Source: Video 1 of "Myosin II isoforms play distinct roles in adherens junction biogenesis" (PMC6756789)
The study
The authors place pairs of MDCK epithelial cells on fibronectin-coated micropatterns 5 µm apart, surrounded by a cell-repellent surface. Adding an RGD-containing peptide (BCN-RGD) makes the surroundings adhesive and releases the cells from confinement. They use this to study how cell-cell junctions are built and what myosin II isoforms NMIIA and NMIIB do there.

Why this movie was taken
It is part of the basic description of the system, with no inhibitor or knock-down mentioned. Two MDCK cells express GFP-E-cadherin (green, the adhesion protein of adherens junctions); Hoechst (blue) stains DNA in the nuclei. Single panel, spinning disk confocal. The printed clock runs from 00:00 to 05:00, most likely hours:minutes; the paper does not say how time zero relates to peptide addition. Only about 32 of the 92 frames are distinct, so many repeat. Scale bar 10 µm.

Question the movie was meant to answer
After release from confinement, how do the two cells and their edges behave relative to each other, and where is E-cadherin over time?

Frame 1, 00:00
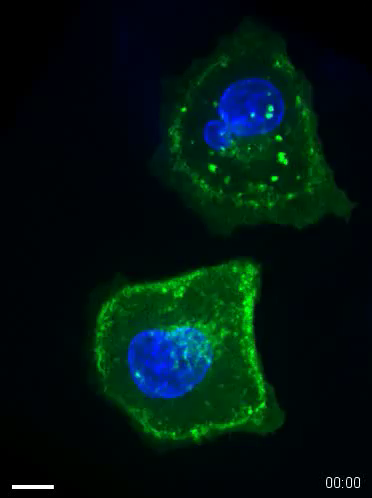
Two MDCK epithelial cells sit close together but are not yet joined, and the movie asks how they turn free edges into a shared adherens junction once the ground between them becomes adhesive. In epithelia generally, Arp2/3-driven actin polymerisation pushes lamellipodia forward until E-cadherin on opposing membranes binds in trans. Catenins then link those clusters to actin, and myosin II tension helps shape and strengthen the contact.

Here a dark gap of several micrometres still separates the cells, so E-cadherin has no partner across it and no junctional band exists. The upper cell is already spreading: a thin, faintly labelled lamella extends well beyond a patchy ring of E-cadherin clusters. That ring may mark its former confined border or the edge of its thicker cell body. Its bright internal spots are probably E-cadherin in endosomes or other trafficking vesicles. The lower cell is less spread, with E-cadherin concentrated close to its free edge, smooth and inwardly curved sides that suggest contractile actin cables, and only small protrusions, clearest at one corner. E-cadherin near its nucleus is probably a Golgi or recycling pool. The upper nucleus carries a smaller DNA-containing lobe or neighbouring body, a nuclear irregularity with no evident bearing on adhesion.

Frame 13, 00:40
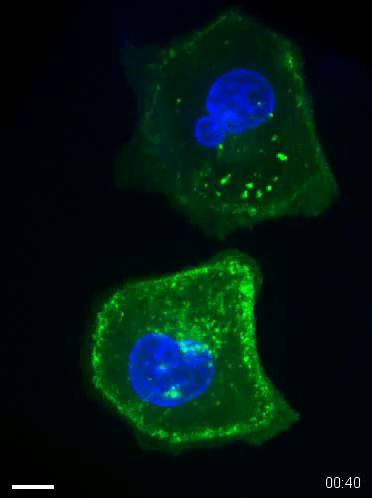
The two cells are exploring the ground between them but have not yet made a clear contact. The upper cell flattens and widens, mostly through a broad lamella on the side away from its pointed corner, while a small tip reaches toward its neighbour. The lower cell answers with a rounded protrusion from its nearest corner and extends its opposite corner, yet its inwardly curved side holds. Probably actin polymerisation drives the protruding corners while contractile cables restrain the sides. The gap has narrowed to a few micrometres.

The upper cell's E-cadherin ring moves outward and fades into scattered clusters, so it is not a fixed imprint of the old border, as I suggested earlier. Spreading and thinning could dilute it, as could endocytosis; uniform bleaching is unlikely, since the lower cell stays bright. Its bright spots, probably vesicles, now gather between nucleus and neighbour, but directed delivery is unproven. E-cadherin puncta become more prominent inside the lower cell, especially toward the gap, with no junctional band yet.

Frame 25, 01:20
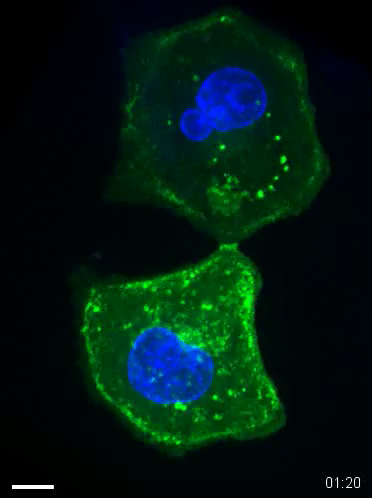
The two cells have made their first contact, and E-cadherin concentrates there almost at once. By 00:50 a narrow bridge joins the upper cell's tip to the lower cell's protruding corner and carries a bright E-cadherin wedge. By 01:00 this has become a short bar across the bridge, and at 01:20 it is still only about 4–5 µm wide, so the contact starts quickly but has barely widened since. Trans-binding probably traps diffusing E-cadherin there, although overlapping membranes could add to the signal.

The lower cell's corner narrows toward the bridge, with an inwardly curved edge on one side and a rounded shoulder on the other, while the upper cell's tip curves inward on both sides. Those concave edges are consistent with actomyosin tension pulling on a contact that holds. The lower cell's far corner on its long concave side retracts while the opposite side keeps spreading.

Inside the lower cell, E-cadherin puncta become larger and spread through the cytoplasm. The border band stands out less mainly because the interior brightens, not because the band dims overall. Endocytosis of unpaired E-cadherin may contribute, but so could newly delivered protein or a change in cell thickness. In the upper cell, clustered spots give way to a diffuse patch behind the contact, perhaps a membrane ruffle or a trafficking compartment; delivery from it to the junction is not shown.

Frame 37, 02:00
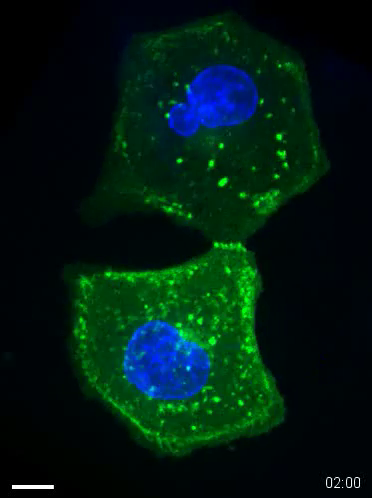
The first contact is growing into a small junction: the E-cadherin bar widens from about 4–5 to 8–9 µm, with most of the gain before 01:40, then nearly holds its width. It resolves into a row of bright clusters, and the lower cell's pointed corner becomes a blunt front. The membranes probably zip sideways as protrusion brings fresh edge into contact and trans-bound E-cadherin clusters. Tension along the inwardly curved free edges beside it may slow further widening, but myosin is not labelled here.

To one side of the junction, the upper cell extends a faint, E-cadherin-poor lamella toward the lower cell's spreading corner, and its nucleus shifts about 2 µm sideways in that direction. The cells may be closing on a second contact, but a gap remains.

In the upper cell, the diffuse patch gives way to compact bodies by 01:40, consistent with a ruffle or membrane pool being internalised. Another clustered patch appears beside the contact by 02:00, so these structures are transient, and none visibly feeds the junction.

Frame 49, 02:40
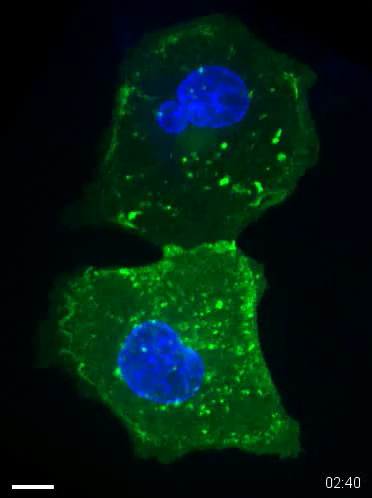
The young junction is now zipping sideways, roughly doubling from about 9 to 17–18 µm. It is almost unchanged at 02:10, then lengthens quickly to 02:30 and more slowly afterward. All the growth is toward the side where the upper cell's lamella faced the lower cell. The opposite end slips back about 3 µm along the lower cell's shoulder, so the junction is shifting as well as growing. The separate second contact I anticipated has not formed; the gap is instead closing outward from the existing junction.

Probably lamellipodia at the advancing end bring membranes together, and trans-binding holds each new stretch. The slipping end may be peeled by tension, or pulled along as the upper cell moves: its nucleus has drifted sideways about 10 µm since the start, in the direction of zipping, against about 2 µm for the lower nucleus. The even row of E-cadherin clusters becomes an uneven, curved band with thick patches at both ends. Cadherin often accumulates at the edges of cell–cell contacts (PMC3722483), but membrane overlap could contribute here.

Away from the junction, the lower cell pushes an E-cadherin-poor lamella past its old border and extends its far corner, so adhesion has not stopped protrusion at free edges.

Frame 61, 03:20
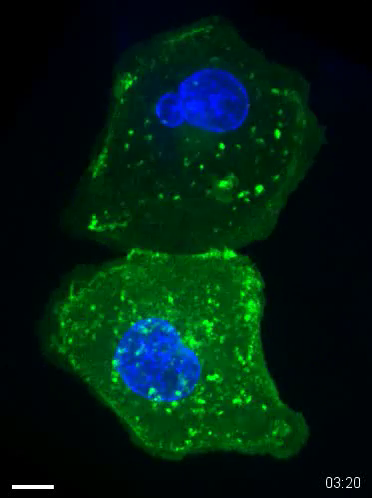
The junction keeps zipping outward in the same direction, from about 17 to 26 µm. It barely lengthens until 02:50, then advances fairly steadily while its opposite end stays almost fixed. At that stalled end the upper cell spreads a broad lamella and softens the notch, yet the contact gains nothing, so protrusion by one cell alone seems insufficient. The lower cell's inwardly curved flank persists there, probably held by tension.

The once-curved band becomes nearly straight, which suggests more balanced pulling across or along it. E-cadherin stays thickest at the margins, with a thinner middle stretch. In other MDCK pairs, E-cadherin and actomyosin likewise concentrate at expanding contact edges while the centre thins.

The upper cell's clustered patch beside the contact breaks into compact bodies by 03:00, again proving transient. In the lower cell, puncta coarsen around and over the nucleus, perhaps as endosomes fuse or recycle, while its far corner swells into a rounded protrusion.

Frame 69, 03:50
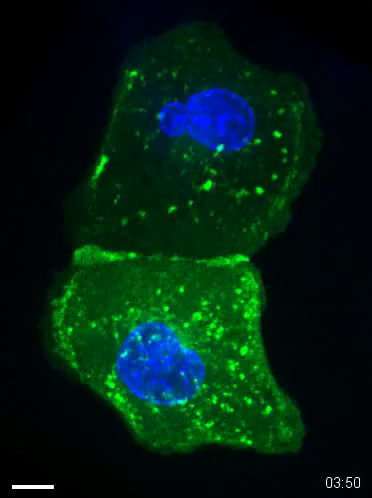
The junction now zips faster, from about 27 to 43 µm, with most of the gain after 03:30. It mainly advances in its established direction, closing the notch between the upper cell's lamella and the lower cell's shoulder, probably as protrusion from both meets and trans-binding secures each new stretch. The long-stalled end also gains about 3 µm, mostly after 03:40, so the restraint there is not absolute.

E-cadherin forms a broad wedge at the advancing end, consistent with overlapping lamellae or recruitment of cadherin and actomyosin, while the older middle thins to a nearly straight line. The upper cell's E-cadherin streak beside the notch disappears by 03:40 as the contact passes that region; it may be absorbed into the junction or internalised.

The upper nucleus and its smaller lobe travel together about 4 µm toward the contact, while the lower nucleus moves only about 1 µm. Over the same half hour, one part of the upper cell's rear edge pulls in by 3–4 µm while the rest of the rear holds. Local rear contraction could drive the nuclear shift, or the cell body may be following its spreading front.

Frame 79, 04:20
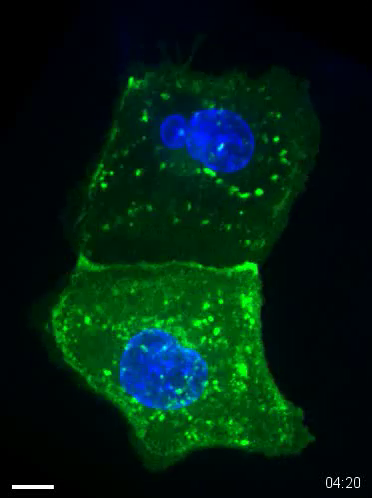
The junction nearly stops lengthening and starts remodelling: its length holds at about 43–44 µm as the leading end draws back about 1 µm and the long-stalled end gains about 2 µm. The broad E-cadherin wedge at the leading end shrinks to a compact triangle by 04:10. That fits my idea that the wedge was partly overlapping lamellae, now withdrawn or tightened into a stable margin, probably by actomyosin. E-cadherin remains strongest at the two ends, and the thin middle becomes gently wavy by 04:20, so tension along it may be low or uneven.

The upper cell's far lamella shrinks little until 04:10, then collapses by about 10 µm, leaving thin retraction fibres where adhesions probably held. Its nucleus moves about 5 µm toward the contact, fastest during this collapse, which suggests contraction of the cell's rear. The nucleus was already advancing before the collapse, though, so that contraction is not the whole cause. The junction and lower nucleus shift the same way by only 1–3 µm while the lower cell extends its far corners, so the pair may be moving as a coupled unit, though slight drift could contribute.

The upper cell's side streak breaks into puncta, consistent with internalisation.

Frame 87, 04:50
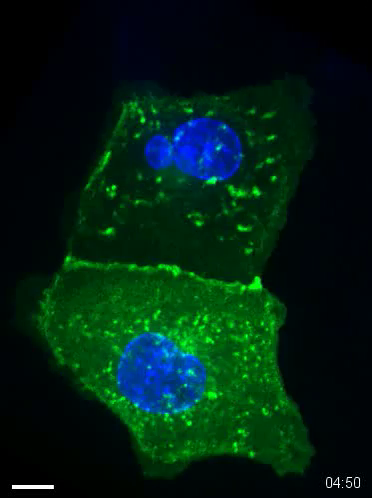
The junction resumes lengthening, from about 44 to 49 µm, so the halt I described at 04:20 was only a pause. Most of the gain comes at the leading end, where the lower cell's shoulder also pushes outward. The long-stalled end swings about 5 µm toward the lower cell, mostly by 04:40, and tilts the contact. Beside it, the lower cell's flank bulges by 04:40 as a rounded protrusion, suggesting that local tension has relaxed or been overcome.

E-cadherin spreads more evenly along the contact: the leading-end triangle fades and a thick cluster forms mid-junction, while the other end tightens to a compact spike. Clustering or inflow could explain this, as could slack folding.

The upper cell's rear retracts about 5 µm more, mostly by 04:30, and its retraction fibres vanish, while one rear corner keeps its lamella. Its nucleus moves about 4 µm, partly sideways, and keeps moving after most of the retraction is done. The lower nucleus barely moves, so the pair is not moving as one rigid unit. The lower cell's large E-cadherin patches break into finer puncta as the upper cell's become more numerous and slightly coarser, probably through separate endosomal sorting.

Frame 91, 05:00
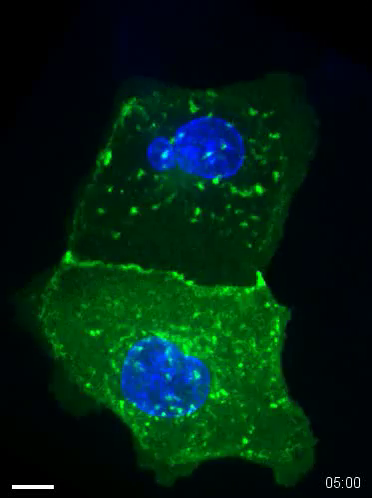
The junction nearly holds its length at about 49–50 µm while its shape and E-cadherin distribution keep changing, so the pair ends the movie with a lasting but still dynamic contact. Toward the formerly stalled end, the line steps toward the lower cell and then runs straight, with ragged E-cadherin spreading slightly into that cell's side. Uneven pulling or tilted, overlapping membranes could cause this. The mid-junction cluster thins into smaller pieces, so it was transient, and both ends sharpen into compact points, consistent with tension from the adjoining free edges.

Beside the stalled end, the lower cell's rounded bulge becomes an angular corner above a concave flank, so the relaxation I proposed there was brief at most. Elsewhere the lower cell extends a new faint lamella along its opposite flank and lengthens its far lobes, protruding away from its neighbour. The upper cell's rear has stopped retracting and its nucleus nearly stops, consistent with a link between the two. Puncta rearrange in both cells, probably through continuing trafficking.

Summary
Two MDCK cells turn free edges into a shared E-cadherin junction by protruding, touching and zipping their membranes together. Protrusion is probably actin-driven; trans-binding would hold each new stretch, and actomyosin would tension the flanking edges, though neither actin nor myosin is labelled. From 00:00 to 00:40 the cells spread across a gap with no junctional band. By 00:50 a narrow bridge joins them, carrying E-cadherin, and the contact is about 4–5 µm wide at 01:20. It reaches 8–9 µm by 02:00, 17–18 µm by 02:40, 27 µm by 03:20 and 43 µm by 03:50, growing almost entirely toward one side after 02:00; the other end even slips back about 3 µm before 02:40. At 04:20 its length nearly holds, with E-cadherin strongest at both ends and a thin, wavy middle, while the upper cell's rear collapses and its nucleus continues toward the contact. The junction then lengthens to about 49–50 µm and keeps reshaping until 05:00. Meanwhile, the lower cell's free-edge E-cadherin band stands out less and less, mainly because its interior, with many puncta (probably vesicles), grows brighter.

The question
The movie answers this clearly for this pair. The cells spread, meet at one point (absent at 00:40, present by 00:50), and extend a lasting junction mostly sideways (01:20, 03:20, 04:20). Free edges keep protruding and retracting, so contact does not stop motility. E-cadherin begins at free borders and in internal puncta (00:00), appears at the first contact, becomes enriched at the junction's ends (03:20, 04:20), and later outlines the whole contact (05:00), with puncta persisting throughout. In the paper's other movies, a control pair also builds a lasting straight junction brightest at its ends, whereas a pair in the ROCK inhibitor Y27 gathers E-cadherin at a contact but separates, touches again and separates. This fits a need for actomyosin in keeping the junction more than in starting it, though each is only one example. The movie does not establish time since peptide addition, the source of junctional E-cadherin, the forces involved or myosin isoform roles.

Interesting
1. The junction grows mainly from one end, while the other slips back and then stalls beside the lower cell's shoulder and concave flank. Edge tension may limit zipping there, or productive protrusion may be missing. The upper cell's own sideways migration is another possibility: its nucleus drifts about 10 µm in the zipping direction by 02:40. The asymmetry is clear; its cause is a guess. Laser-cutting that flank, or locally activating Rac in both cells, could separate these explanations.

2. The upper cell's cytoplasm within about 9 µm of the junction contains almost no E-cadherin puncta, already at 02:40 and still at 05:00. The lower cell also has fewer beside the junction than deeper in, but its brighter background makes this harder to judge. A thin lamella or dense actin network could exclude vesicles; puncta outside the focal plane are another possibility. I am fairly sure of the upper cell's pattern, not its cause. Z-stacks with actin and Rab5/Rab11 markers could test this.

3. The upper nucleus advances about 12 µm toward the contact between 03:20 and 04:50, then nearly stops. About 6 µm of this comes before the rear collapses between 04:10 and 04:20, when only part of the rear edge is pulling in, so the collapse cannot be the sole cause. Rear contraction may help, and forward pull from the widening front may too; this is correlation in one cell. Local inhibition of rear contractility or disruption of nuclear–cytoskeletal linkage, with nuclear tracking, would test causation.

